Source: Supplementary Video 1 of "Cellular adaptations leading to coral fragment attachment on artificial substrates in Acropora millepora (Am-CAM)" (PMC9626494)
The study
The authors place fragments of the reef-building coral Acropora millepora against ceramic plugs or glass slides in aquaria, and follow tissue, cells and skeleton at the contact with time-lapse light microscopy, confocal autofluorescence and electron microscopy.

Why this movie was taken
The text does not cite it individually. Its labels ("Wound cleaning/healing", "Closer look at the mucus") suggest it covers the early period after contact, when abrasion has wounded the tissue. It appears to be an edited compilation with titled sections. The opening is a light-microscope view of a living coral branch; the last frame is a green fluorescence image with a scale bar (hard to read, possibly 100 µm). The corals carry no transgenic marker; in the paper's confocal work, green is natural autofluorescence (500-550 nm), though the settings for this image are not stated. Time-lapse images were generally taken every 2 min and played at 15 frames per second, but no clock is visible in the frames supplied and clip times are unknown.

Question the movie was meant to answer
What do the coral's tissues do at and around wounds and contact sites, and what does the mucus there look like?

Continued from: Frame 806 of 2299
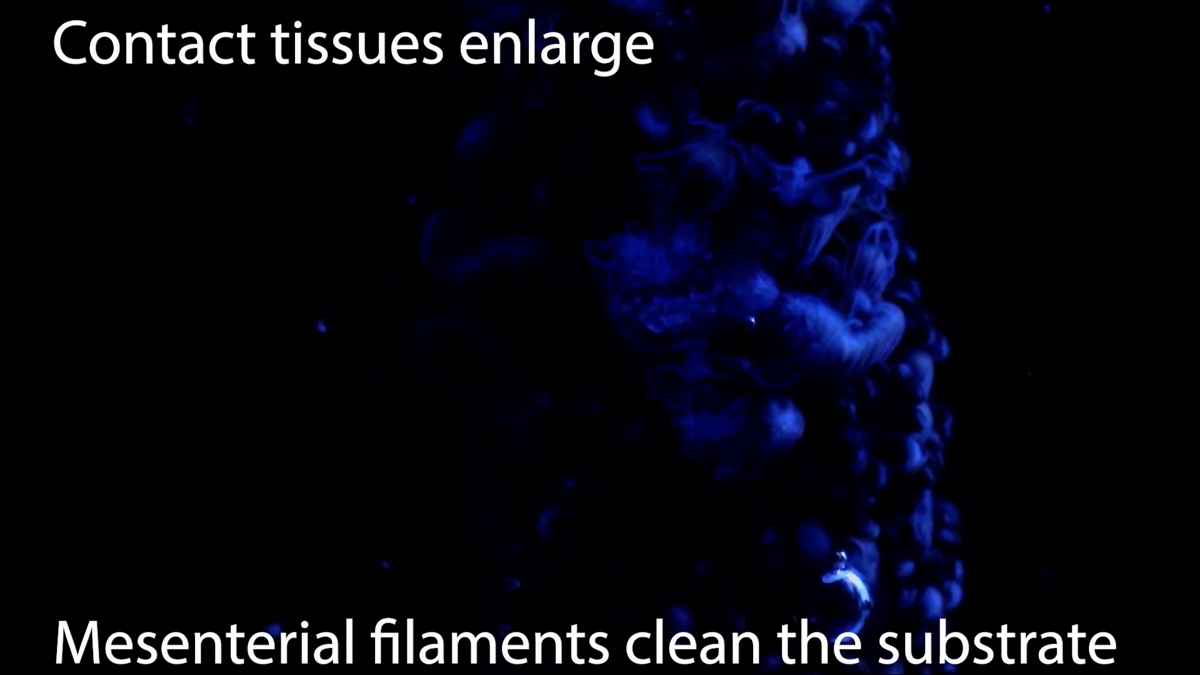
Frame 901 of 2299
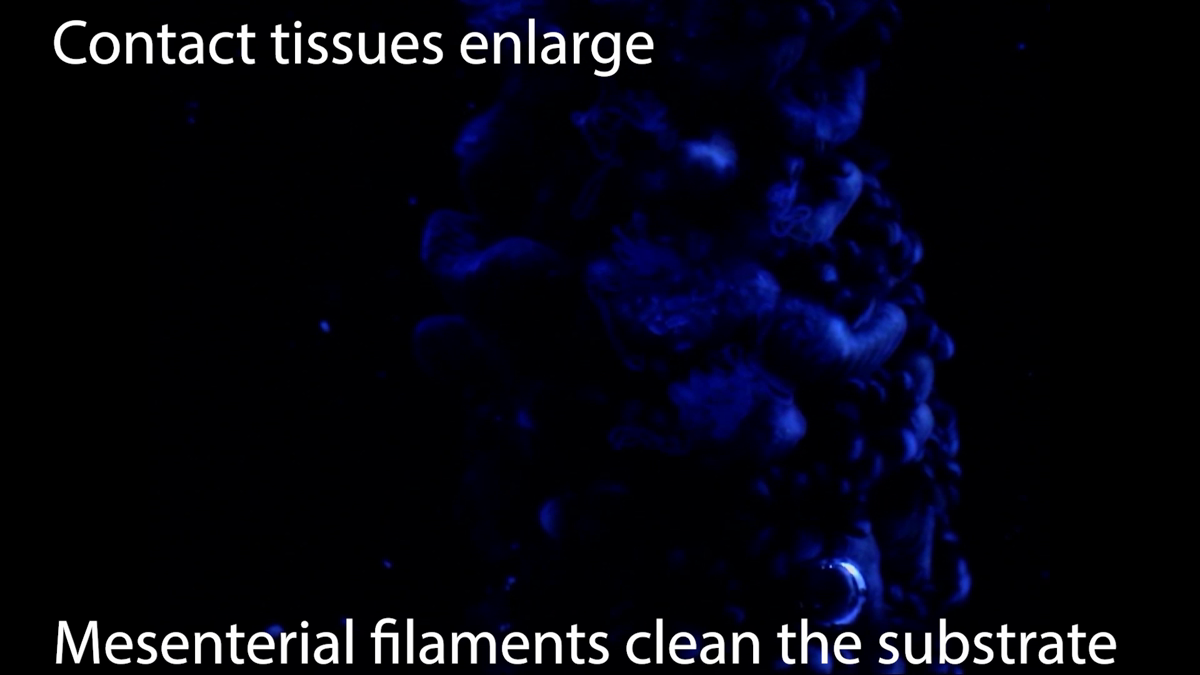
The coral keeps its filaments working through the dim period, as a series of short local sweeps rather than one extension followed by withdrawal. At the usual two-minute spacing this lasts about three hours. That spacing would also make the preceding lit phase about 20 hours long, whereas later work by this group used a 10-hour day [PMC12567118], so the true time may be nearer half. Either way, sustained release does not need bright light. The tangle along the large wound's upper edge swells, re-coils and then thins. The mat beside the lower damaged tip repeatedly shrinks and spreads again, and at times a long cord links the two sites. Cords on the far-flank corallites clear, return, and finally leave a small coil against one ribbed wall.

Cilia and contractile tissue probably drive this reworking, bringing digestive secretions back to the same surfaces. The repeated returns suggest that residue or microbes still attract the filaments, though cleaning itself is not visible.

The large wound's granular centre keeps its pattern and extent while the cords above it rearrange, so it is a fixed surface, probably bare skeleton, and has not closed. Neighbouring corallite walls do not visibly thicken, so the titled enlargement of contact tissue is not evident. Far-flank tentacles shift but remain exposed.

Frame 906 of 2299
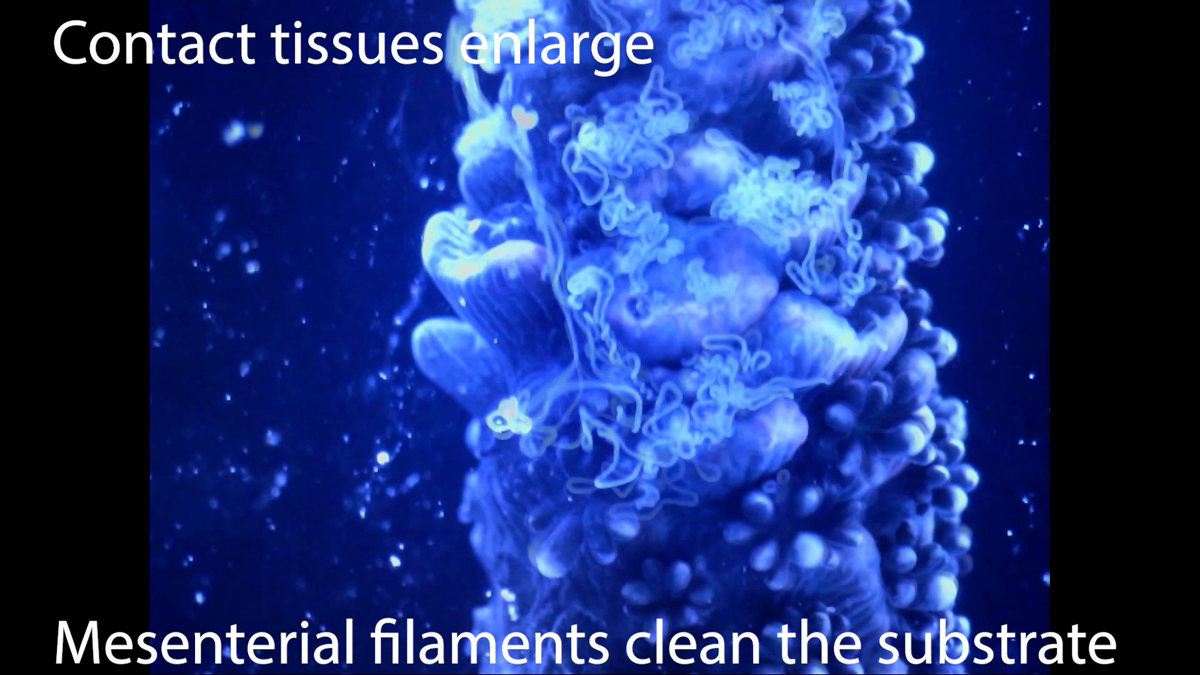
The large wound has closed over: the faceted centre that kept its pattern through the dim period has been replaced by a smooth, rounded dome. Coenosarc has probably spread across the bare skeleton, with small pale points still showing on the surface. The lighting changes abruptly, probably at an edit that removed part of the night, so the closing itself is not seen and its duration is unknown. In related corals, contact wounds heal within one to two days [PMC12567118]. At one end of the dome is a small ringed pit with pale points inside, which could be a polyp's opening forming or a remaining gap.

The coral also has filaments out across much of the branch. Dense coils lie on the wound's neighbours and along the far-flank corallites, and a few cross the dome. Some of these may already have been out but hidden in the dark, so my last note may have undercounted them.

Long strands run down the near flank toward a bright knot, perhaps stretched filaments or mucus holding debris. The new dome fits the titled enlargement of contact tissue, though it is not clearly wider than the lip before. Polyps below and along the far flank hold plump tentacles open, so they remain active alongside this cleaning.

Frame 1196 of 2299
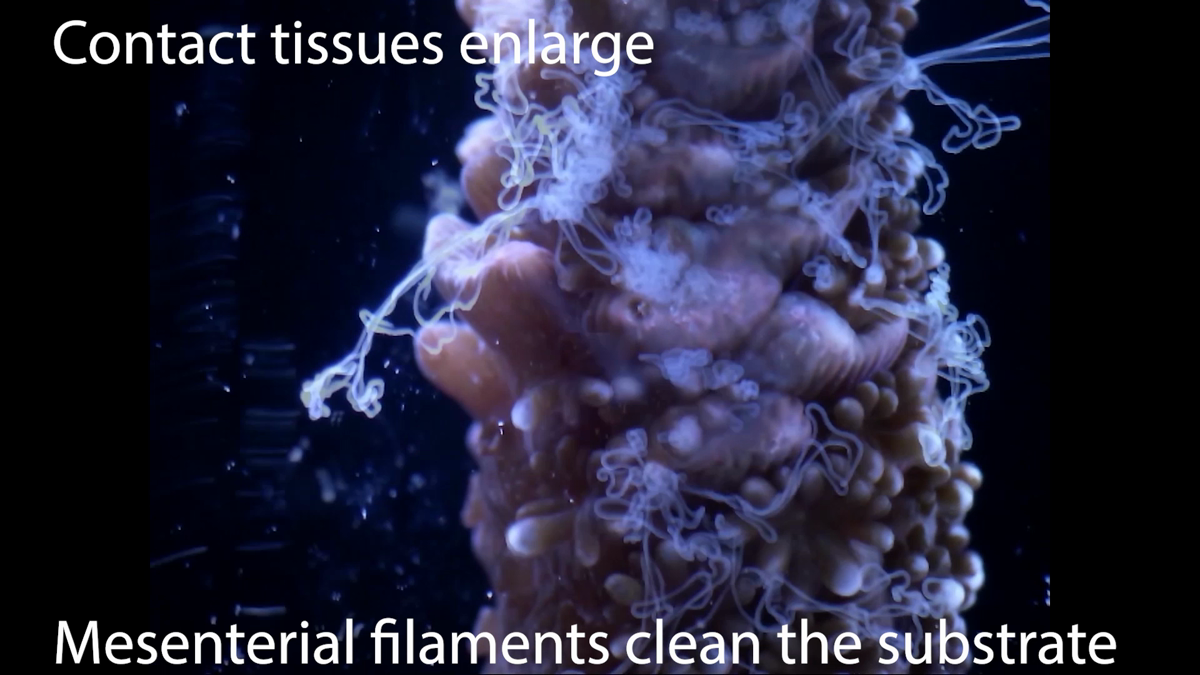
The coral sustains a far-reaching filament bout, about five to ten hours depending on the true frame spacing, as blue-rich light gives way to brighter, whiter light. Cords on both flanks stretch out as bundled stalks with coiled ends, sweep to new positions, then shorten, so fewer reach far by the end. Meanwhile dense mats form and disperse on a near-flank lip and beside the dome, and loops spread over the lower polyps. Cilia and contractile tissue probably drive this shifting between sites, with digestive secretions acting wherever cords settle. The stalk-and-coil form suggests the long strands and knot I left open last time were filaments rather than mucus.

Whiter light supports tissue cover on the former wound: its dome stays smooth and rounded, without the earlier sharp facets. The ringed pit neither widens nor closes, as expected of a polyp's opening more than a healing gap. The dome is paler than the surrounding coenosarc, perhaps holding fewer algae, and does not clearly grow. Lower polyps open their tentacles, then shorten many late, possibly in response to light or filament contact.

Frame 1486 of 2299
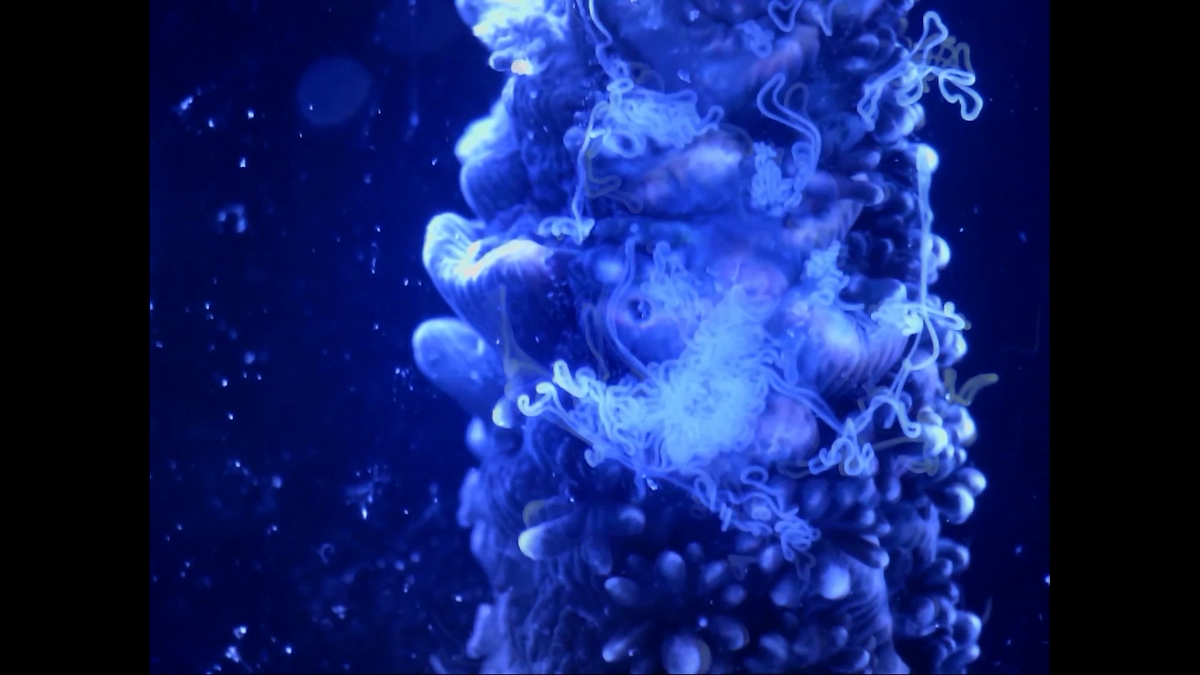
The coral keeps its filaments out for another five to ten hours or so, but shifts its main effort from above the healed dome to the damaged tip below. Mats first thicken over the dome's upper edge and the corallites above, while loops sweep the lower polyps. As the light turns bluer, those mats thin and a dense tangle builds on the lower tip, finally spreading up across the dome. Long stalks on both flanks persist until late, then mostly shorten. Cilia and contractile tissue probably redirect the cords, perhaps toward remaining residue.

Once loops leave the lowest polyps, their tentacles form plump rosettes, so filament contact or the light may have kept them short.

The dome, when uncovered, stays smooth without clear growth. Its pit keeps its place and size, which slightly favours a mouth over a closing gap, though no tentacles ring it.

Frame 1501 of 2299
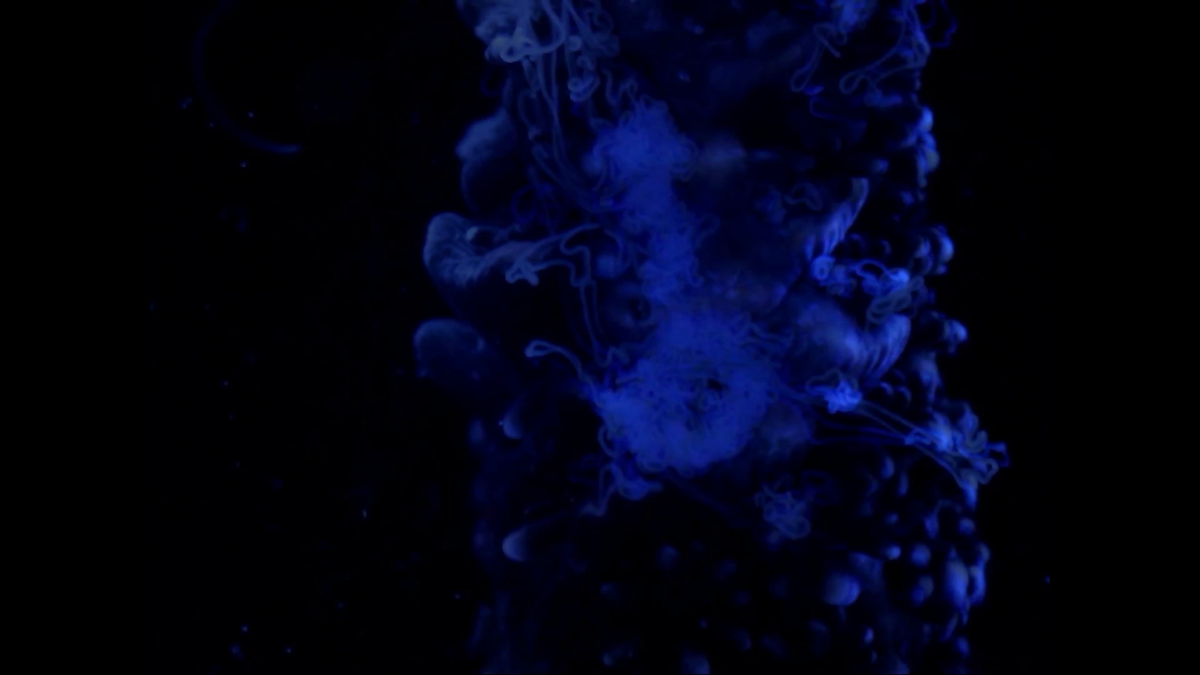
The coral rebuilds filament cover above the dome without giving up the lower tip, so the shift of effort I described was only a temporary change in balance. Within 15 to 30 minutes, depending on the true frame spacing, the lower tangle rounds into a compact mat, while the small mat above re-coils, thickens and sends loops down over the dome until a nearly continuous band joins the two. This link is largely made before the light drops steeply, so darkness did not start it.

The lower mat keeps a small central gap, from which its cords may spread; that would fit release through a mouth or torn tip, though their roots are hidden. Cords skirt the dome's pit rather than visibly leaving it, so it shows no sign of supplying them. Long cords also drop onto the striped near-flank lip, and a bundle reaches the far flank, probably by ciliary crawling and contraction.

Rounded tentacle tips remain visible below, but the darkness prevents judging retraction or healing.

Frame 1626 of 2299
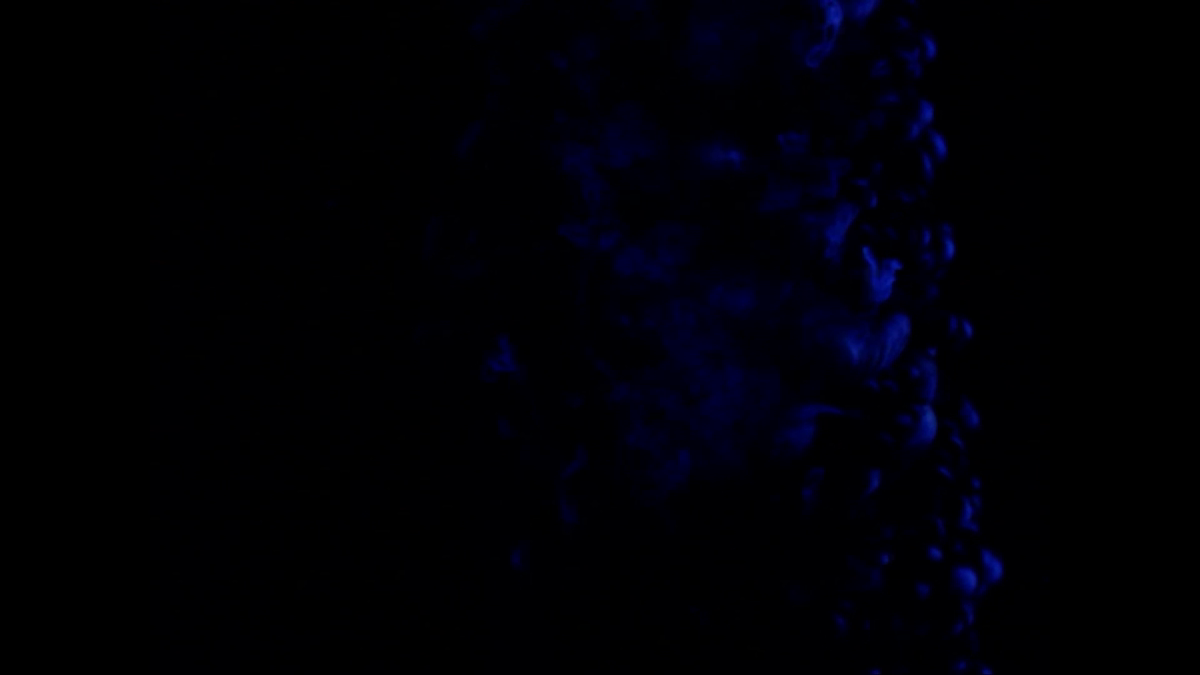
The coral keeps its filaments working through the dim period, about two to four hours depending on the true frame spacing, but exchanges concentrated mats for broader, shifting cover. The compact mat on the lower tip quickly spreads into a mesh over most of the dome and the face between, while cords pile onto the ribbed far-flank lip. They later clear from that lip, leaving its ribs exposed, then gather on the corallite above, first as a dense tuft and later as a few open loops. Cilia and contractile tissue probably carry the cords between these surfaces, giving each a brief digestive sweep.

The mesh over the dome opens into separate clumps, with cords reaching briefly toward the near flank, then thickens again over the dome and lower tip late on. It is still present as the light fades. The bundle that reached beyond the far flank is gone early. By the end, a small coil remains distinct beside the ribbed lip, suggesting local withdrawal there.

Rounded tentacle tips persist along the far flank, so those polyps stay at least partly extended during filament release. Tissue closure cannot be judged.

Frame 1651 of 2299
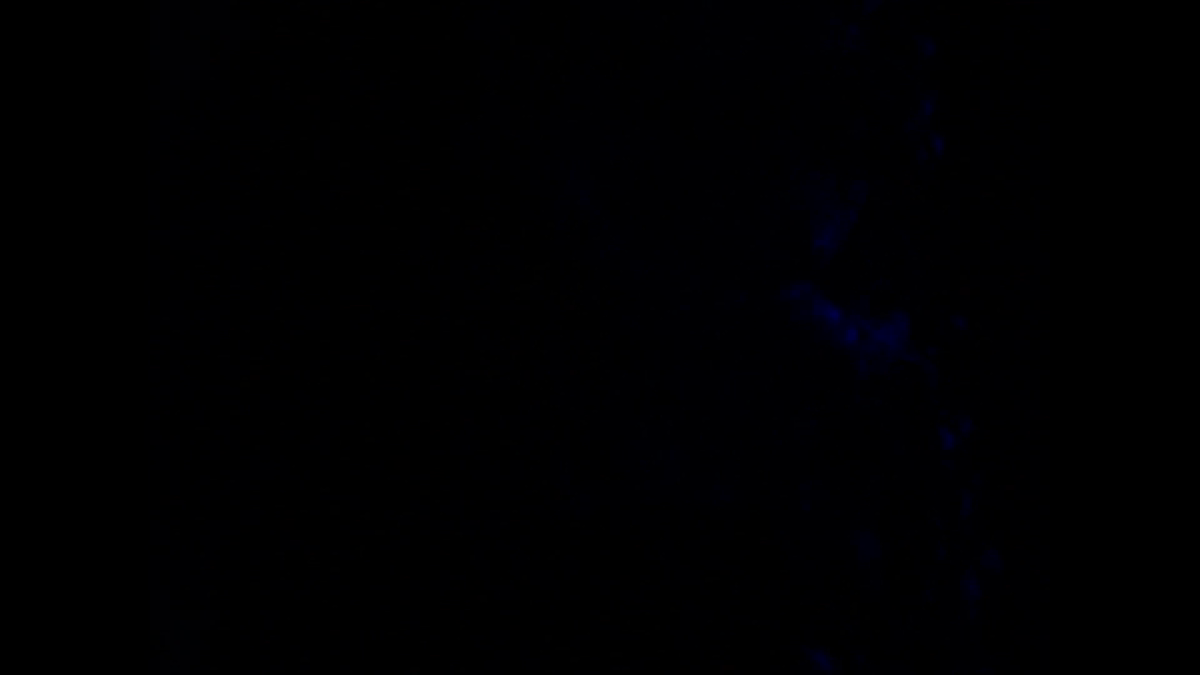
The coral sends filaments back onto the ribbed far-flank lip as the light falls to near darkness, within 25 to 50 minutes depending on the true frame spacing. The small coil beside the lip first tightens into a knot and shifts toward the corallite above, where a short hooked cord shows. A looped strand then links the two, and a lumpy band finally lies along the lip where smooth ribs were visible before. The withdrawal I suggested there was therefore probably only a pause. Ciliary crawling and contraction could move cords this far, and a return to a surface already swept fits repeated digestion of residue. The last views are so faint and blocky, though, that sparse light on the ribs could also look lumpy.

A few rounded tentacle tips remain visible along the far flank, so some polyps there are still extended. The dome and lower tip are lost in the dark, which says nothing about their filaments or healing.

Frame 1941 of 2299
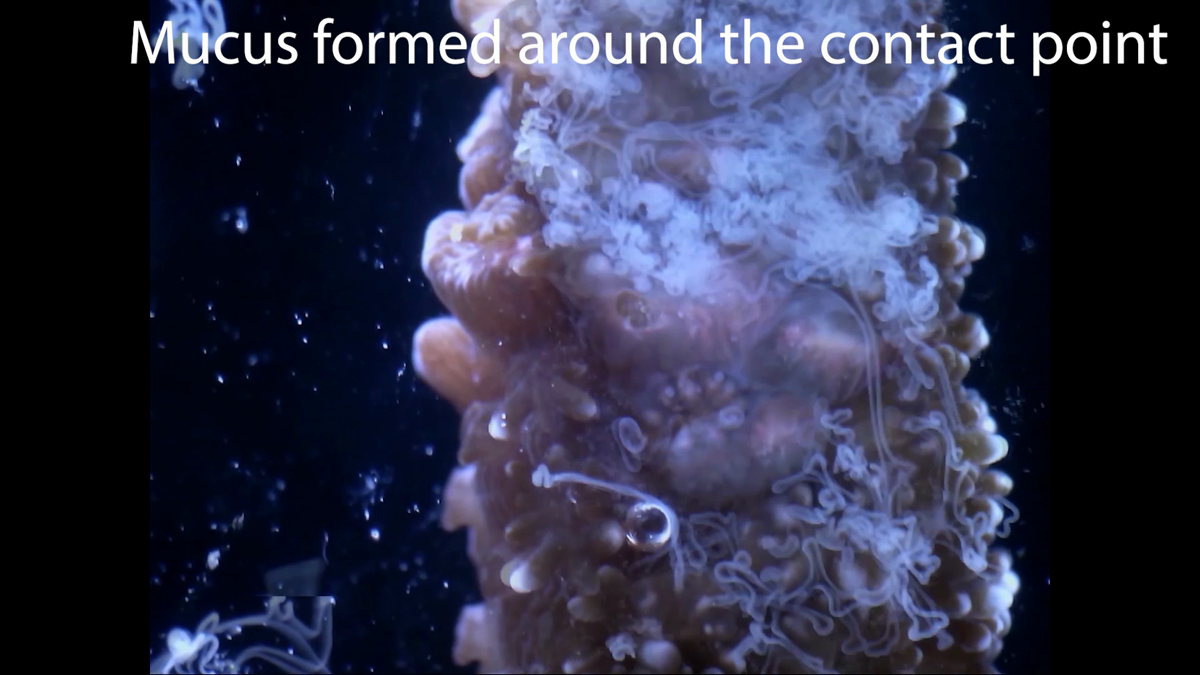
The contact tissues have enlarged, and the coral then gathers its filaments into a thick mat just above the dome. After a probable edit that removed part of the night, the dome's pit is about twice as wide as before, although the uninjured lips nearby keep their size and position. Curled, pale structures inside it look like septa or withdrawn tentacles, so it is most likely a polyp's opening that has widened, although stretching of the tissue could also open it. The dome is broader and flatter and blends into the corallite above. Over the next five to ten hours, the gaps between the dome and the two rounded lips beside it fill until their outlines nearly meet.

A translucent haze fills these gaps and keeps its outline while filaments come and go. The new title says mucus forms around the contact point, so the haze may be mucus, perhaps a cushion or early adhesive, but thin tissue spreading against a surface could look the same.

Cords first lie across most of the face and reach past both flanks. Two mats then thicken above the dome and join into a broad band. The lower tip is covered once more and then cleared, exposing plump tentacles, although loose cords and a few outlying bundles remain. Cilia and contraction probably pack the cords where residue or contact with the surface holds them.

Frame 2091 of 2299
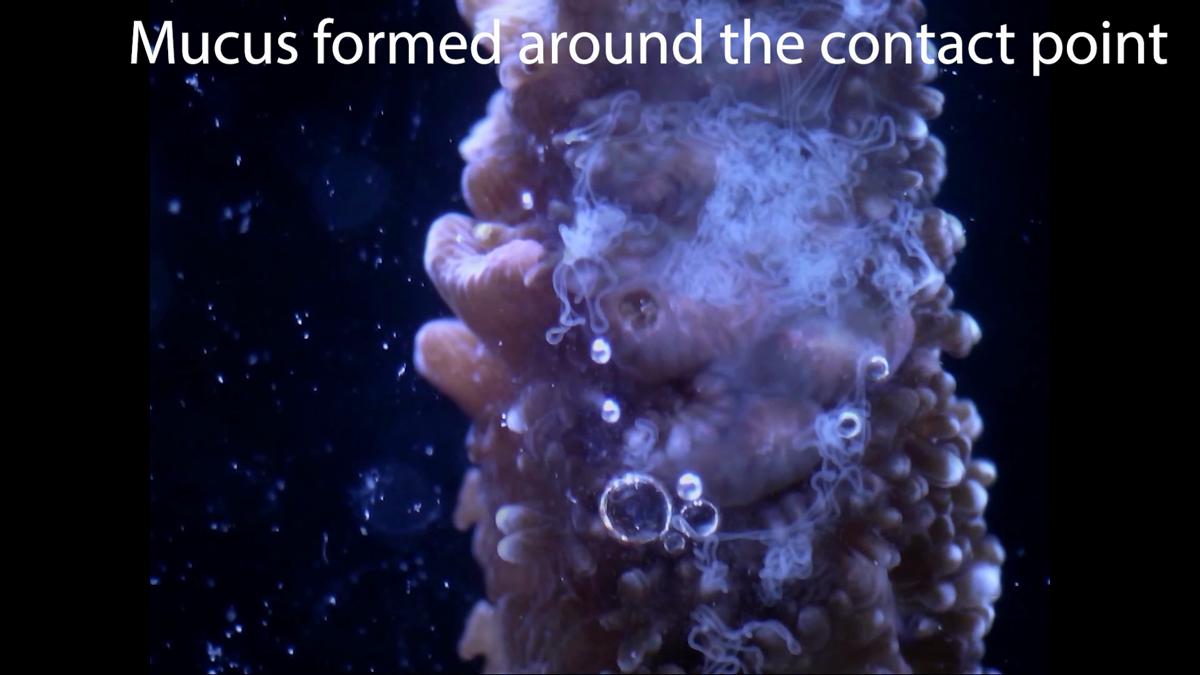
The coral scales back its filament cover over two and a half to five hours, leaving the contact area more exposed. Cords below the dome first thicken and sweep past the far flank, then thin. The mat above shrinks toward one side, then spreads again as a looser web, so withdrawal is partial. A long bundle reaches beyond the near flank only briefly.

On the lower lip, plump tentacles shorten as filaments cover them. A compact ball later sits where the rosette had been, then largely disperses, which fits cords leaving and re-entering that polyp's mouth.

Bubbles multiply, and the largest grows while staying in place. Algal oxygen probably feeds them, with mucus or nearby glass holding them.

The haze around the rounded lips persists as the cords thin, so it is a separate layer, but it could still be mucus or thin tissue. The dome and the lips beside it stay nearly edge to edge, and the widened pit neither closes nor grows. A ribbed margin becomes distinct on the lip nearest the far flank, perhaps spreading contact tissue, although departing filaments may simply have uncovered it.

